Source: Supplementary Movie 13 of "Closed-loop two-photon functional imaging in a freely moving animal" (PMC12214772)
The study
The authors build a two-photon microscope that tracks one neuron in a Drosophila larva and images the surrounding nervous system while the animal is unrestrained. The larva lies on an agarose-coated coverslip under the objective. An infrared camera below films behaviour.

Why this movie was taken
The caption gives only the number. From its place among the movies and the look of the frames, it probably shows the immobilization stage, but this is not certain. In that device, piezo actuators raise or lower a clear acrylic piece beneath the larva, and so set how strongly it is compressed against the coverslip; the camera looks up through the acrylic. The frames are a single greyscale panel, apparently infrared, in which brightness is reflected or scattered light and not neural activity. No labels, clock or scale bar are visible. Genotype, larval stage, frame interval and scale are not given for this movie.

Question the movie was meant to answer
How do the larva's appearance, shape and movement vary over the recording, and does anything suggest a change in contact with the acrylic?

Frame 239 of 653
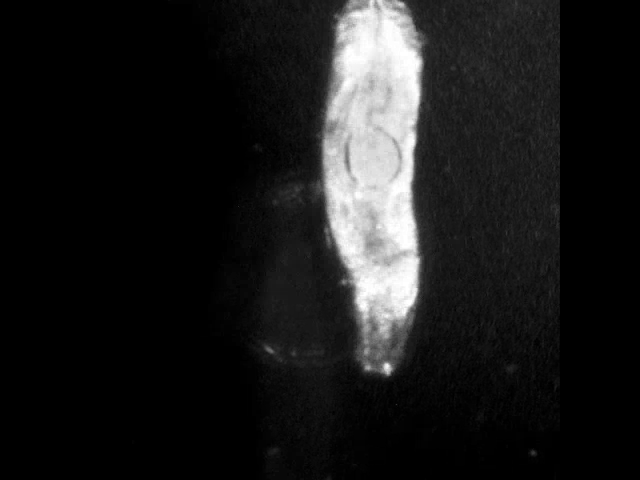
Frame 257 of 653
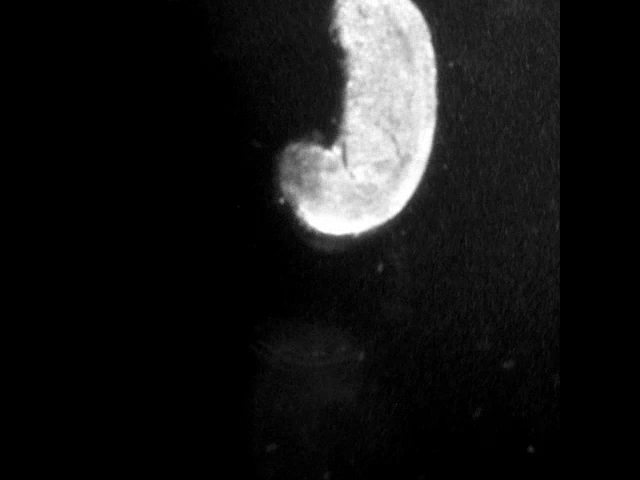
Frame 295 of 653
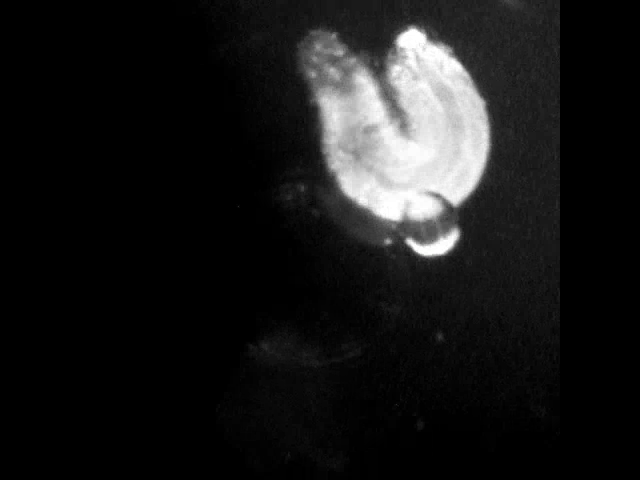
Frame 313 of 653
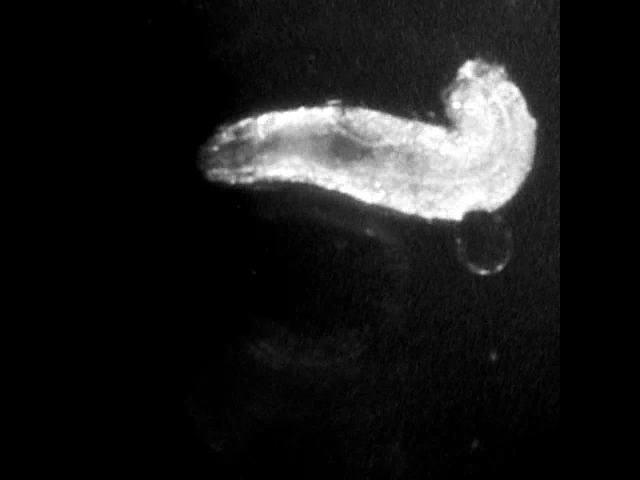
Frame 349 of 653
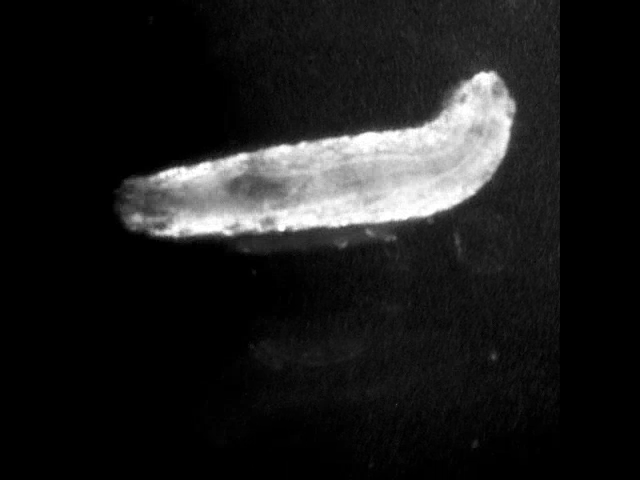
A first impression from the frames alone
A faint ghost of the body comes and goes with the load and might report the gap to the acrylic. Seen: a dim grey copy of the flank lies beside the body at 205 to 261, 295 to 354 and 559 to 615. It follows the bend at 257, 313 and 578. It is weak or absent in the flattened frames (94 to 168, 373, 441 to 503). At 224 to 261 a second dim patch lies farther away. My notes do not explain it. Inference: it is probably light from the larva reflected by, or falling on, a nearby interface such as acrylic or agarose, so its offset could grow with the gap. That would be a cue to load independent of body width, in a movie where acrylic position is not shown. It is also nearly gone at 634 and 653, when my notes saw no renewed squeezing, which is unexplained.

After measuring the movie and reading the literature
Larva's dim ghost is an inverted stray reflection
The faint patch beside the larva is mostly a stray reflection turned by 180 degrees about a point fixed in the camera view, so its position does not show the gap to the acrylic, although in this one animal its brightness dropped at both squeezes and jumped at both releases.

The movie shows one larva on agarose, squeezed and released by acrylic and filmed from below in infrared. The caption already notes that a leftover droplet reveals a gap to the acrylic after the first release. The first reader proposed that the offset of a faint ghost of the body could measure that gap. The decisive tests, a fixed object at known piezo heights and a view without the objective, cannot be run here.

The ghost is real but is two things. The large patch is best described as the larva rotated by 180 degrees. With one fixed centre for all frames, inversion beat a fixed translation or mirror in 22 of 27 frames. Three of those wins are meaningless because nothing fitted at 305-323, and it lost in five. Parameters from early frames carried over to late ones (0.50, against about 0.2 for swapped templates), although late frames alone preferred a larger ghost. The bent head at 257 appears inverted. The early centre lies close to the centre of a faint ring. The ring stayed within 2 pixels in four of five comparisons while the substrate clearly moved in two; the fifth was unreliable. The ring thus seems to belong to optics fixed in the view, not to the acrylic, which rides on the stage. That it is the rim of the two-photon objective is inference. The thin flank band is another reflection; its reach follows the position of the flank (199 frames), not body width. Offset is therefore no measure of the gap.

Brightness does follow load in this animal. At fixed pixels it fell at both first contacts. Its largest rise in each window came at the final release, between 187 and 189 and between 541 and 543, when the body was already narrow; matched control pixels changed far less. None of 20 narrow frames between squeezes reached the level of 19 released frames, and control pixels moved slightly the same way. In those two rises a closed bright line appeared on the body. I read it as a water bridge pinching off. Whether water, illumination or focus changes the ghost is untested, and black clipping and saturation limit the measurement.

The fading at 634-653 is modest (14.9 to 13.0) and unexplained. No other movie could test the ghost; in Movie 14 even an injected one was missed. In the text and figures I looked at, the paper does not mention it. Verdict: a stray-light artefact, with at most a minor and uncalibrated use as a sign of release.

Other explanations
1. Reflection from acrylic, offset set by the gap (first reader): for, brightness follows load; against, fixed inversion centre and a ring that does not move with the substrate, while the acrylic rides on the stage. About 5%. Ghost size and blur did differ between blocks, but fits are too unstable to use.
2. Cast light or shadow on agarose: would be a translated patch. Against, one shift gives 0.37; for, translation beats inversion at 225 and 235 and free per-frame shifts fit well. About 7%.
3. Position alone sets what is seen: explains the reach of the flank band, not the large ghost's brightness steps at the same pixels. About 10% for the large ghost's brightness.
4. Ghost dims because the larva dims: body mean fell 189 to 160 while ghost pixels fell 14.2 to 4.7; narrow frames between squeezes had a brighter body (200) and a dimmer ghost than released frames (196). Saturation and black clipping block exact ratios. About 15%.
5. Change of focus or larval height on release, without any role for water: not excluded. About 25% for the brightness.
6. Droplet: a small circle, separate from the body-shaped patch. Under 3%.
7. Compression or display change: far background stays 20.1-21.8. Control pixels do move slightly in the same direction. Under 3%.

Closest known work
Nearest opened: PMC12214772, the source; same movie, reports the droplet as evidence of a gap. Left over: the inverted ghost and its brightness steps, which I found nowhere in it. PMC10303936 (opened, keyword passages): same group's earlier piezo compression device watched by infrared camera; no ghost or contact signal in those passages. PMC11265794 (opened, keyword passages): larval contact and force measured by calibrated interference in a microcavity; same broad aim, different physics. Not opened, search result only: PMC8115156 (stray light in optical instruments), PMC4311649 (meniscus snap-off). That reflections near a lens axis give inverted ghosts is general optics knowledge, not taken from a paper here.

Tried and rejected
One global translation or single mirror. Scale and blur as gap readout: block fits range from 0.18 to 2.0. Local on-minus-off contrast: missing for many early frames, replaced by fixed pixels. Flank-band reach as load cue: follows position. Movie 14: bad segmentation, then a blind test. Speck lists for stage motion, replaced by block matching. An earlier draft misstated the frame number of the flank-band correlation; the recount is 199.

